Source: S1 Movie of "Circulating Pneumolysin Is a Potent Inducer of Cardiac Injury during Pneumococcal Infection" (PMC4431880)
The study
The authors ask whether and how pneumolysin (PLY), a pore-forming toxin of Streptococcus pneumoniae that binds membrane cholesterol, affects heart muscle cells, using infected mice and cultured HL-1 cells, a mouse cardiomyocyte line that contracts spontaneously when confluent.

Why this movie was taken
It accompanies the measurements of intracellular calcium in HL-1 cells given 1 μg/ml purified PLY, a dose the authors class as sub-lytic. Cells are loaded with a calcium dye (written "Fluor-4AM", probably Fluo-4 AM; green, brighter when calcium rises) and filmed by time-lapse confocal microscopy. Single panel; the grey background looks like a transmitted-light image, but the paper does not say. The first two calcium waves are the untreated control; PLY is added after them, and the same field is followed. The exact frame of addition is not marked. No clock or scale bar is visible and the frame interval is not given; many of the 67 frames are repeats (about 29 distinct).

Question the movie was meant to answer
Does adding PLY change the calcium signal in these cells, in its level, its timing, or its coordination between cells, compared with the untreated period?

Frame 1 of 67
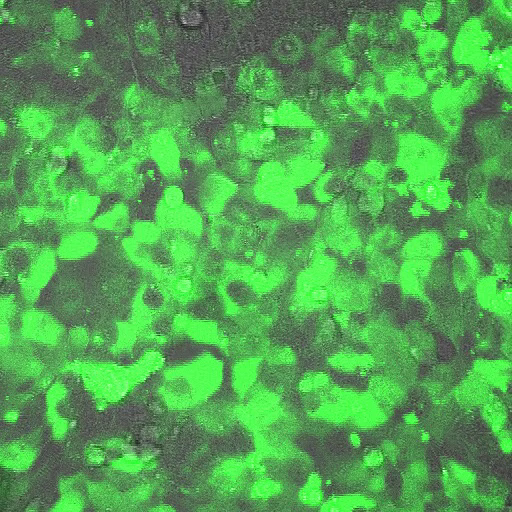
These HL-1 cardiomyocytes form a crowded, nearly confluent sheet that normally works as an electrically coupled network. In such cells, a spontaneous action potential opens L-type calcium channels, the entering calcium triggers ryanodine receptors to release more from the sarcoplasmic reticulum, and SERCA and the sodium-calcium exchanger then clear it. Gap junctions pass the excitation to neighbours, so calcium rises as a wave across the sheet and drives contraction. Pneumolysin threatens this cycle because it assembles on membrane cholesterol into large pores, which could let calcium leak in outside the control of the channels. A sub-lytic dose asks whether handling and coordination fail before the cells burst.

At this point the sheet is untreated. The cells retain dye, so most membranes are probably intact, but their signals differ widely: strongly fluorescent cells touch dim ones, and several show a darker, probably nuclear, region. Calcium may differ between them, but a single-wavelength dye also reports uneven loading and cell thickness, and a few rounded bright cells may be stressed or loosely attached. One frame cannot tell rest from a passing wave. The brightest cells look saturated, so further rises will be readable mainly in the dimmer ones.

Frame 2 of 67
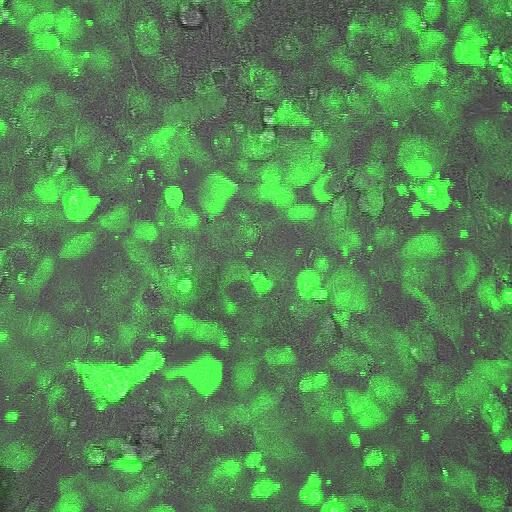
The untreated sheet is coming down from a calcium rise. Most cells across the field dim together, as expected if excitation shared through gap junctions has passed and SERCA and the sodium-calcium exchanger are clearing the cytosol. So frame 1, which I could not place, was probably within the first control wave, and much of its brightness was calcium rather than dye loading alone. Bleaching or a focus shift fits poorly, because cells in the upper-left corner brighten while others fade and the fine background texture stays put.

Those corner cells form one continuous patch of neighbours that rise together, with a clear border against the fading sheet. They are therefore more likely the last cells reached by the wave than cells firing on their own, although part of the delay may come from the image being scanned over time. Recovery is not uniform either. A minority, including the large angular cells in the lower left and several small rounded ones, stay bright. They may clear calcium poorly or hold more dye, and saturation could hide a partial fall. This unevenness precedes any toxin, so it belongs to the baseline.

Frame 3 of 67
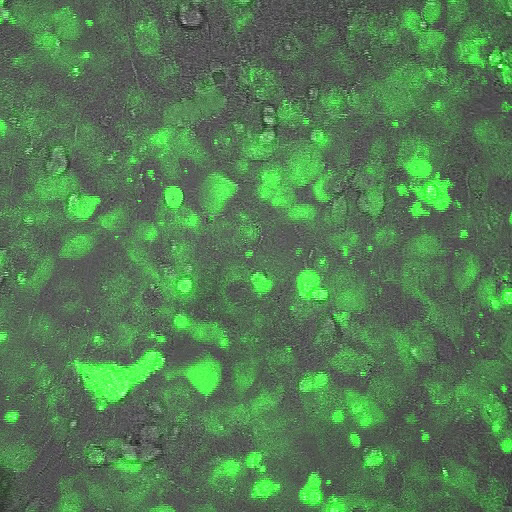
The sheet continues to relax: calcium is still being cleared from the cytosol, probably mainly into the sarcoplasmic reticulum by SERCA and out of the cell by the sodium-calcium exchanger. Many cells that were still bright have now dimmed, including a small triangular cell high in the upper centre and the group toward the upper right. A larger, kite-shaped cell below and to its left, which I will call the triangular upper-centre cell, has only begun to fall. The upper-left corner cells, which rose while the rest were falling, have fallen too. Theirs was a brief transient that they could clear, as expected for the last cells reached by the wave.

Differences in recovery are now easier to interpret. Of the two large angular cells at lower left, the right-hand one has lost signal along its edges and process, so it is slow to recover rather than fixed at high calcium. Its larger neighbour, the ragged cluster at right and several small rounded bodies barely change. These are probably dye-rich, saturated or already damaged cells, and they will be poor reporters of any toxin effect.

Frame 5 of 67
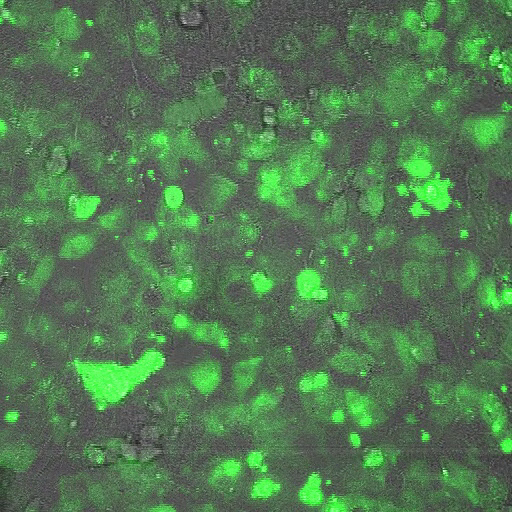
Most of the sheet is now close to diastolic calcium, and one cell fires against that quiet background. A triangular cell near the right edge about doubles its signal across its whole body between frames 4 and 5 while its neighbours stay dim. It probably had its own trigger, either a spontaneous action potential or calcium release from an overloaded sarcoplasmic reticulum. Weak gap-junction coupling could keep that signal from spreading, although this cell could also be the first to enter the second control wave. Beside the right-hand angular cell, only the upper corner of a tapered cell flashes while its body stays level, so this is at most a local release and not a whole-cell transient. Isolated single-cell firing therefore exists before toxin and has to be counted as baseline.

Recovery elsewhere is unequal in speed. The triangular upper-centre cell loses most of its signal by frame 4, whereas the right-hand angular cell falls in steps through frame 5, confirming that it clears calcium slowly. The rise at the right edge takes one frame, consistent with fast release.

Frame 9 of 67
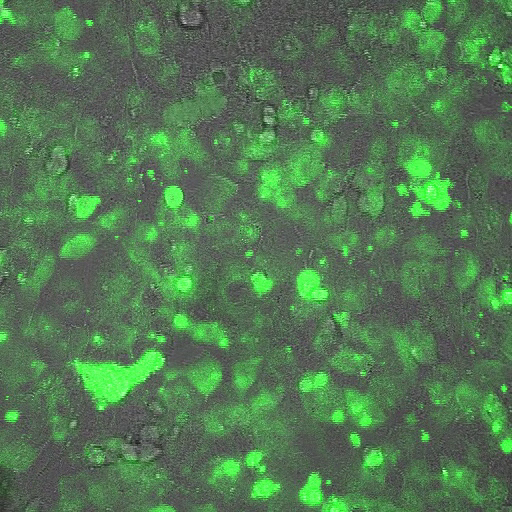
The sheet sits in the quiet interval between control waves, and the cell near the right edge completes its own calcium transient. Its signal falls at frame 6, is mostly gone by frame 7 and is near its neighbours' level by frame 9. The cell can therefore still clear calcium, probably through SERCA and sodium-calcium exchange, so its rise was not a lasting leak. Neighbouring cells did not fire after it, which weakens my suggestion that it led the second wave and favours a local trigger that failed to spread, perhaps because of weak coupling or refractory neighbours.

The triangular upper-centre cell and the right-hand angular cell dim a little further, a slow tail of recovery. The flash in the tapered cell's upper corner is gone by frame 6, so it too was brief. Similar small flashes, far smaller than a cell, appear for a frame at a time elsewhere in the sheet; they may be local calcium release or moving dye-filled bodies. A small body at the extreme upper-left corner ends clearly brighter with nothing around it changing, possibly another independent rise. The saturated cells are unchanged.

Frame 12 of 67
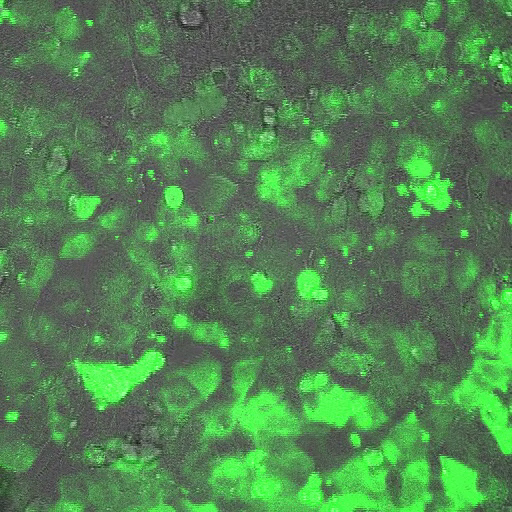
A new calcium wave is entering the sheet, probably the second control wave. After little change through frame 11, cells along the lower part of the field and the lower right edge light up together within one frame, while the upper sheet and most of the left stay diastolic. This abrupt recruitment of neighbours suggests an action potential passing through gap junctions and triggering sarcoplasmic reticulum release in each cell. Slow calcium diffusion would spread more gradually. If the image is scanned line by line from the top, the upper cells may simply have been recorded before the wave arrived, so an origin below is uncertain. The front slants, however, reaching higher along the right edge than on the left, and that favours excitation arriving from the right.

Several cells that were barely visible, including an angular one at lower right, now approach saturation: their dimness reflected low calcium, and they remained excitable. The right-hand angular cell's neighbourhood rises only modestly, perhaps at the wave's edge.

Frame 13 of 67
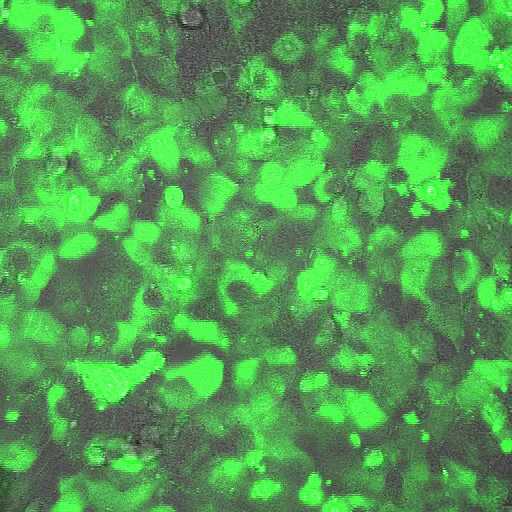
The second control wave has now swept through the rest of the sheet, while the cells that fired first already clear their calcium. Cells across the upper and left parts brighten strongly, many to saturation, including the right-hand angular cell; the triangular upper-centre cell rises several-fold, and the right-edge cell that fired alone earlier takes part. The lower-right angular cell and much of the right edge have dimmed sharply. Line scanning could explain a top-to-bottom difference, but at the same height the lower-left cells rise as the lower-right ones fall, so excitation probably travelled leftward. This one-frame spread fits gap-junction conduction with local sarcoplasmic reticulum release.

The upper-left corner group, which was reached last in the first wave, fires with this one too. Coupling or excitability is not universal: a pale, broad cell group in the upper centre barely responds. Before toxin, most cells thus share a coordinated transient, and early responders can recover within one frame.

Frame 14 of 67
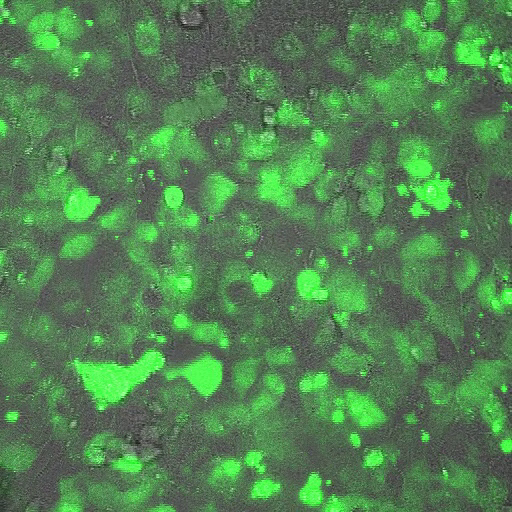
The sheet is now relaxing from the second control wave. Most cells that peaked in frame 13 have dropped well below saturation together, as expected if sarcoplasmic reticulum release has stopped and SERCA and the sodium-calcium exchanger are clearing the cytosol. Cells on the left lose most of their signal in this one step, much as the sheet did after the first wave, so a coordinated rise and rapid fall is the untreated pattern.

The fall exposes compact, often rounded cells that remain saturated, such as one at left whose flatter neighbours have dimmed. The right-hand angular cell also lags again, consistent with its slow clearance.

The upper-left group falls with the rest, except for one small oval cell within it, which stays at its peak while its neighbours dim. A small oval cell beside the tapered cell brightens a little further. Both joined the wave in frame 13, so these look like late or prolonged responses to the shared excitation rather than independent firing, and they belong to the untreated baseline. The pale upper-centre group returns to its resting signal.

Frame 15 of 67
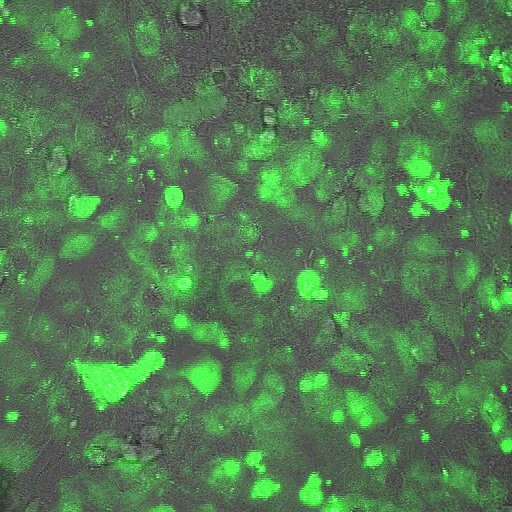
The sheet is still clearing calcium from the second control wave, and the cells that lag now account for most of the change. The triangular upper-centre cell loses much of its remaining signal, and the right-hand angular cell retreats from saturation at its edges and process, much as both did after the first wave. That repeat suggests clearance speed is partly a property of each cell, perhaps set by SERCA or exchanger activity, although heavy dye loading can also buffer calcium and prolong the decay.

The compact cell at left that I listed as still saturated now dims along one side, so at least part of it, or a cell overlapping it, had taken part in the wave behind the saturation. The small upper-left oval cell, which held its peak a frame longer than its neighbours, now loses about two thirds of its rise, and one cell at lower left falls too. The large ragged angular cell and several rounded bodies do not change. Recovery still follows the untreated pattern, with no visible sign of toxin.

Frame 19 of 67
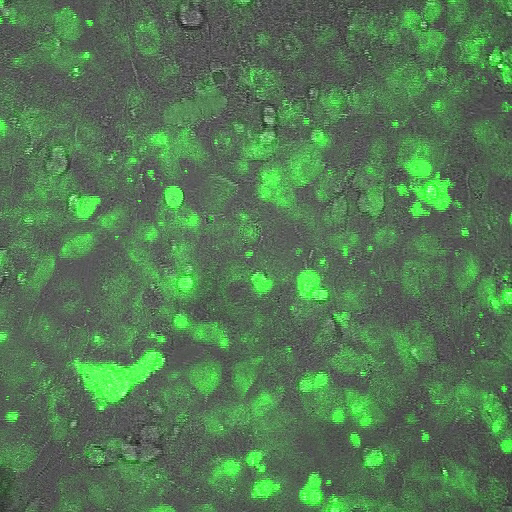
The sheet has returned to its quiet interval after the second control wave, and the slow-clearing cells finish removing calcium. The right-hand angular cell takes its largest drop by frame 16, falls more through frame 18 and then levels off at a moderate signal. The triangular upper-centre cell sinks almost to background. Both slow cells thus still recover, so they retain working clearance, probably by SERCA and sodium-calcium exchange. The small upper-left oval cell completes its decay to its earlier level, and the small oval cell beside the tapered cell also fades, so their prolonged responses were reversible.

The tapered cell's upper corner flickers, as it did before the second wave, while its body stays almost level. That is more like brief local release, or a moving bright body, than a delayed response of the whole cell.

The saturated cells stay the same, and no new wave or general calcium rise appears. Toxin may or may not be present yet; the sheet still behaves as it did between control waves.

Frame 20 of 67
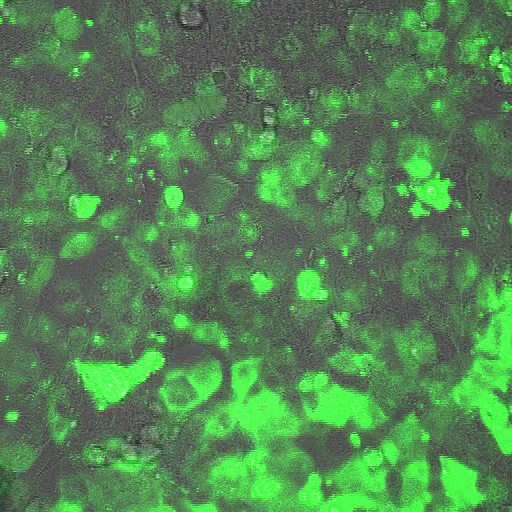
A new calcium wave is entering the sheet, again along the lower field and lower right edge. Neighbouring cells there rise within one frame, several to saturation, while the upper sheet stays diastolic. The front slants as in frame 12, higher along the right edge than on the left, so excitation again probably comes from the right. That suggests a recurring pacemaker, perhaps just outside the field, with gap junctions passing on excitation and each cell releasing sarcoplasmic reticulum calcium. Scan timing may still create the divide between lower and upper sheet, so an origin below remains unproven. The tapered cell and the left part of the right-hand angular cell are caught as they fire: their cytoplasm brightens around a still dark centre, probably the nucleus, which calcium reaches later.

If frame 1 was the first control wave, this is the third, possibly the first with toxin; if the authors counted only complete waves, it is still control. It arrives 8 frames after the last onset, against at least 11 before, so the sheet is firing sooner if the frames are evenly spaced. Abrupt, organised recruitment looks like excitation; a pore leak alone would not readily explain it.

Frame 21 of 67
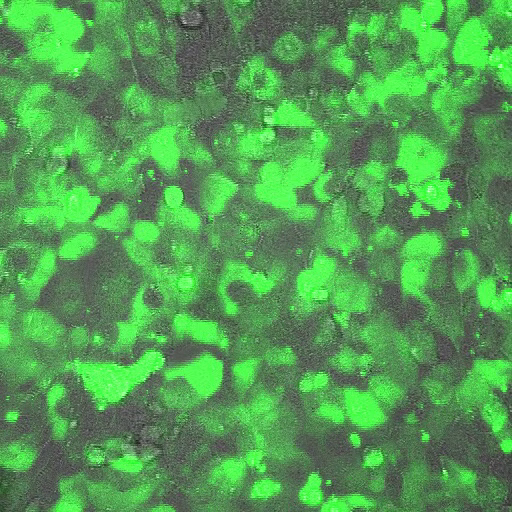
The wave has now crossed to the upper and left parts of the sheet, while the first responders clear their calcium. The upper-left group, the triangular upper-centre cell and many upper-right cells rise to or near saturation in one frame, as the lower-right angular cell falls almost to background and the right edge dims. This repeats the sequence of frames 12 and 13, with the pale upper-centre group again barely responding, so the route and the participants are largely preserved. That supports a recurring pacemaker with working gap-junction conduction, and sarcoplasmic reticulum release and removal that still cycle quickly.

Recovery differs even between neighbours: in the lower centre, one cell stays saturated beside others that have dimmed. What I called the right-hand angular cell is probably two overlapping cells, because its right lobe saturates while the ring-shaped left part fades.

If toxin is already present, it has not yet visibly disrupted coordination or caused sustained calcium loading across the sheet.

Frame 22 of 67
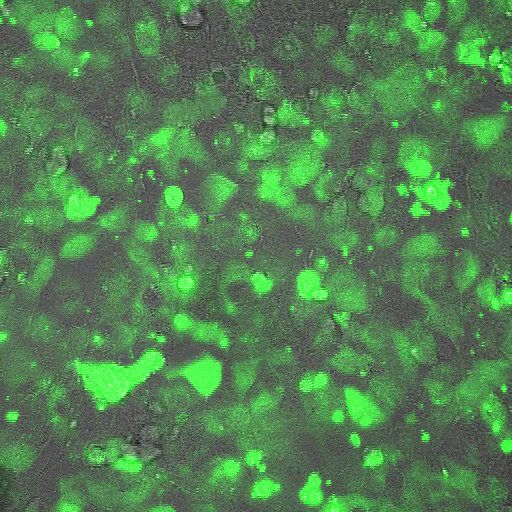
The sheet is relaxing from its third visible wave: most cells that peaked in frame 21 clear much of their calcium together within one frame. The upper-left group and the broad upper-right cells fall far below saturation, as they did after the second wave. SERCA and sodium-calcium exchange therefore probably still outpace any leak; if pneumolysin is present, its pores are not yet holding calcium high across the sheet.

One cell fires while its neighbours fall: the triangular cell near the right edge, the same one that fired alone in frame 5. It joined the second wave but sat out this one in frame 21, and now lights up a frame late. It may be weakly coupled, slow to become excitable again, or driven by its own trigger. The small upper-left oval cell stays at its peak while the cells around it dim, as in frame 14, so its prolonged response is repeatable.

The decay exposes compact saturated bodies above the ragged cluster and in the centre, where part of an arc-shaped signal fades. These probably overlie or adjoin cells that can still cycle calcium. The right lobe of the angular pair remains saturated, consistent with its earlier slow recovery.

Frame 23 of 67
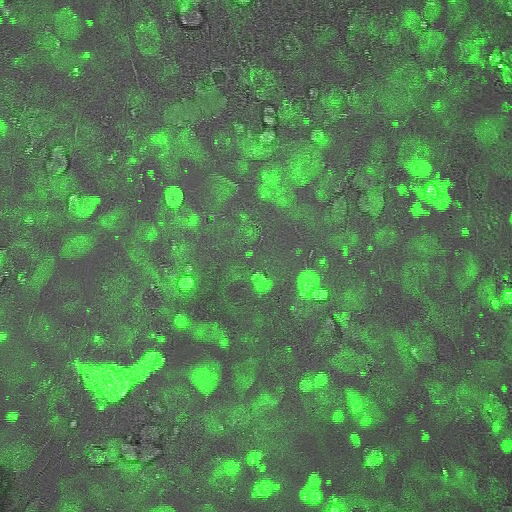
The sheet is finishing its recovery from the third visible wave, and most of the change comes from the same cells that lagged before. The right-hand angular cell loses signal from its edges and left process around a still-saturated core, while the compact cell at left dims along its upper-left side. The small upper-left oval cell, the triangular upper-centre cell and one at lower left also fall. This closely repeats frame 15, so each cell's recovery speed is largely reproducible, whether set by SERCA and exchanger activity or by dye buffering. Pneumolysin, if present, has not visibly slowed it.

The triangular cell near the right edge loses most of its late rise within one frame, which makes that a brief transient rather than a lasting leak. The lower-centre cell that outlasted its neighbours now drops below saturation over much of its body, so it too was clearing slowly.

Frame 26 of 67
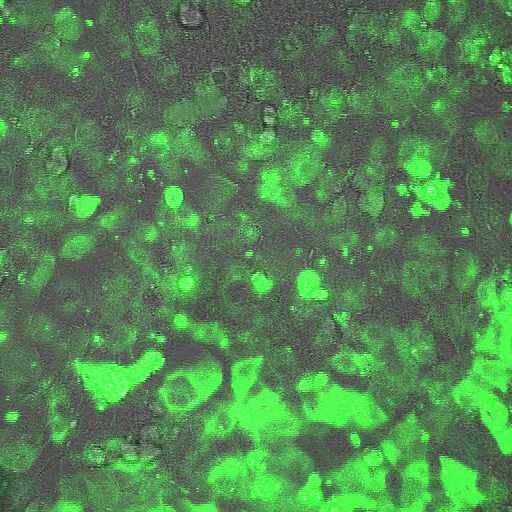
The sheet fires again, with excitation appearing first in the lower field and right edge for the third time in view. Through frame 25 the cells only relax: the right-hand angular cell and triangular upper-centre cell keep dimming, with no general calcium rise. By frame 26 the lower-centre, tapered and lower-right angular cells brighten abruptly, many to saturation, while the upper sheet stays diastolic. The front slants the same way as before, higher on the right, so the wave probably follows the same leftward route. That strengthens the case for a recurring pacemaker, with gap-junction conduction and sarcoplasmic reticulum release still working, although scan timing could still set the border with the upper sheet.

By either count, two control waves have now passed, so this one probably follows PLY addition. Onsets are 8, then 6 frames apart, after at least 11. Pores could hasten firing by depolarising pacemaker cells or by loading their calcium stores, but spontaneous drift in rate could also explain the shortening, since only one untreated interval was recorded. If toxin is acting, it alters timing before resting calcium or coordination visibly changes.

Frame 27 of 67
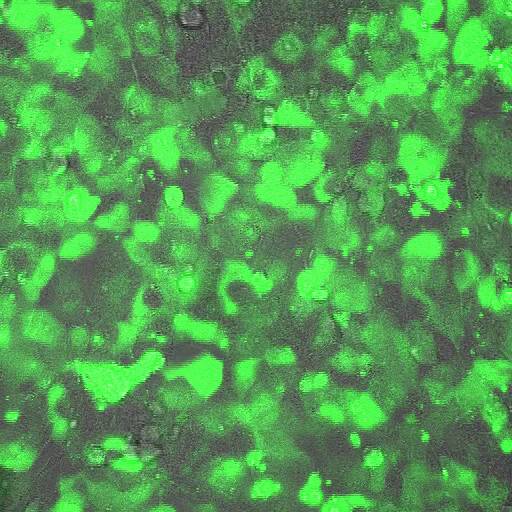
The sheet completes its fourth visible wave in the established order: the upper and left cells now release calcium while the lower and right-edge cells that fired first clear theirs. The upper-left group and many upper-right cells rise to saturation, as the lower-right angular cell falls far and the tapered cell dims. Even local details match frame 21: the right lobe of the angular pair saturates while its ring-shaped neighbour fades, and one lower-centre cell outlasts those around it. The triangular cell near the right edge again sits out. The pale upper-centre group barely responds, but a small compact cell beside it, almost silent in the second and third waves, begins to brighten.

If PLY is now present, excitation probably still spreads by gap junctions, and early responders still remove calcium within one frame, so any leak remains within the reach of SERCA and the exchanger. The shorter spacing before this wave has therefore not visibly cost coordination or recruitment. Saturation hides whether peak calcium has changed, and this frame catches too little of the late responders' decay to judge their recovery.

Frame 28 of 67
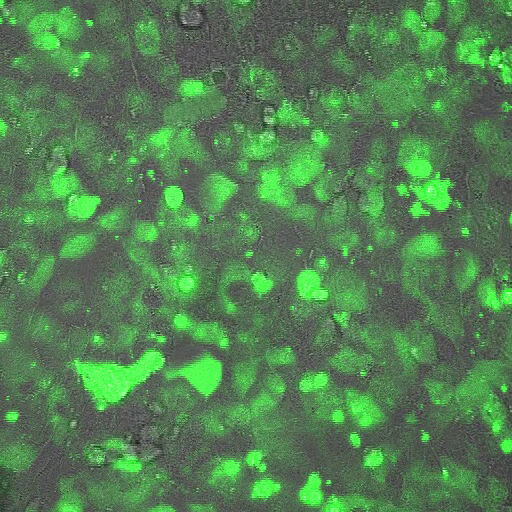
The sheet is relaxing from its fourth visible wave, and most late responders clear much of their calcium together within one frame. The upper-left group and the broad upper-right cells fall far below saturation, as they did after the second and third waves. Any pneumolysin leak is therefore probably still outpaced by SERCA and sodium-calcium exchange, with no sheet-wide calcium retention. The right-hand angular cell stays near saturation and the triangular upper-centre cell dims only partly, matching their established slow recovery.

Two cells break from this pattern. The compact cell beside the pale upper-centre group brightens sharply, to more than eight times its resting signal. A rounded cell at left, just above the compact saturated one, goes on rising past its wave response; after the two previous waves it was level or already falling by this stage. Either could be a delayed response, an independent store release or local calcium entry through toxin pores, and one frame cannot tell. Whether they recover will help separate a transient from lasting entry. The small upper-left oval cell again holds its peak longer than its neighbours, and the pale group itself barely changes.

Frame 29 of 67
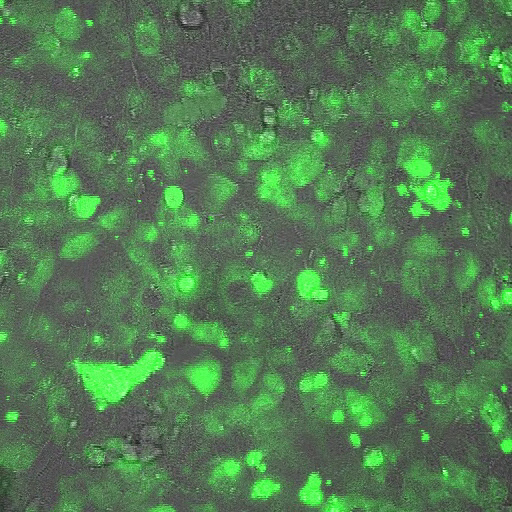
The sheet is in the late part of recovery from its fourth visible wave, and most cells still clearing calcium are the usual slow ones. The right-hand angular cell loses signal from its edges and left process around a saturated core, and the triangular upper-centre cell, the small upper-left oval cell and one at lower left also fall. This is close to frames 15 and 23, so SERCA and sodium-calcium exchange probably still work at about their earlier pace across the sheet, even if pneumolysin is now present.

The two exceptional cells part ways. The compact cell beside the pale upper-centre group loses about half its rise within one frame, so it had a brief transient, which argues against an unchecked pore leak there. The rounded cell at left does not recover: it stays at its peak, more than twice its resting signal, when in the previous two waves it was falling by this stage. Calcium in this one cell is therefore held up, by continued release, poor clearance or a local leak; the dye cannot say which. So far, the change in wave timing has come without failure of clearance in the sheet, but one cell now retains calcium.

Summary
HL-1 cardiomyocytes share excitation through gap junctions. Each action potential triggers calcium release from the sarcoplasmic reticulum, and SERCA and sodium-calcium exchange then clear it. This mechanism is known from other work; the movie shows only calcium. Times are frame numbers, because the interval is not given. All 67 frames differ from one another, so I treat them as evenly spaced. My step-by-step notes stop at frame 29; this summary covers the whole movie.

Fourteen waves are visible, first seen at frames 1, 12, 20, 26, 31, 36, 40, 43, 47, 51, 55, 59, 63 and 67. The first two are probably the untreated pair. In every wave caught as it arrives the front slants the same way, with the right side ahead and the upper left last. Its height varies between waves, as line scanning of a fast wave would produce, so the leftward route is firmer than an origin below. After each wave most cells clear quickly, while a few slow ones take several frames.

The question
Timing changes most. Onsets lie about 12, 8, 6, 5, 4.6 and 3.8 frames apart, then hold at about 4, so the sheet fires roughly three times as often as in the untreated interval. The acceleration follows the first two waves, as expected if PLY causes it. However, addition is unmarked, only one untreated interval exists and no vehicle-treated sheet was followed.

Coordination is kept: about 85–89% of the responsive area is recruited in each complete wave, before and after. Level shows no clear sheet-wide rise when compared at the same delay after a wave, but waves come so close together that slow cells no longer fully relax. Saturation hides peak changes.

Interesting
1. The rate climbs and then plateaus while waves stay organised. That suggests a faster pacemaker rather than failing clearance; pores could depolarise pacemaker cells or load their stores. A different pore-forming toxin, from group B Streptococcus, also raised transient rate in rat cardiomyocytes [PMC2409074]. I am sure of the acceleration, less of its cause. Compare vehicle and non-pore-forming PLY, with and without low external calcium.

2. A few cells hold calcium between waves, and only after the probable addition: a rounded cell at left (27–33), one at upper right (about 43–55, then recovering), one in the upper centre (65–66), and an elongated one near the right edge whose signal creeps up more than twofold from about frame 30 and does not recover. Local leak, failed repair or store overload could explain this. The control period was short, so involvement of PLY is a guess. A membrane-impermeant dye beside the calcium dye would test for pores.

3. A triangular right-edge cell fires on its own at frame 5, a frame late at 22, skips the waves at 27 and 32, then follows about every second wave (36, 44, 53, 60). Weak coupling or long refractoriness could cause this. From frame 60 it stays raised, perhaps through incomplete recovery. Test with paced stimulation and connexin-43 staining.

4. The pale upper-centre group barely responds to any wave; it may be uncoupled, damaged or not muscle. Dye transfer and troponin staining would tell.

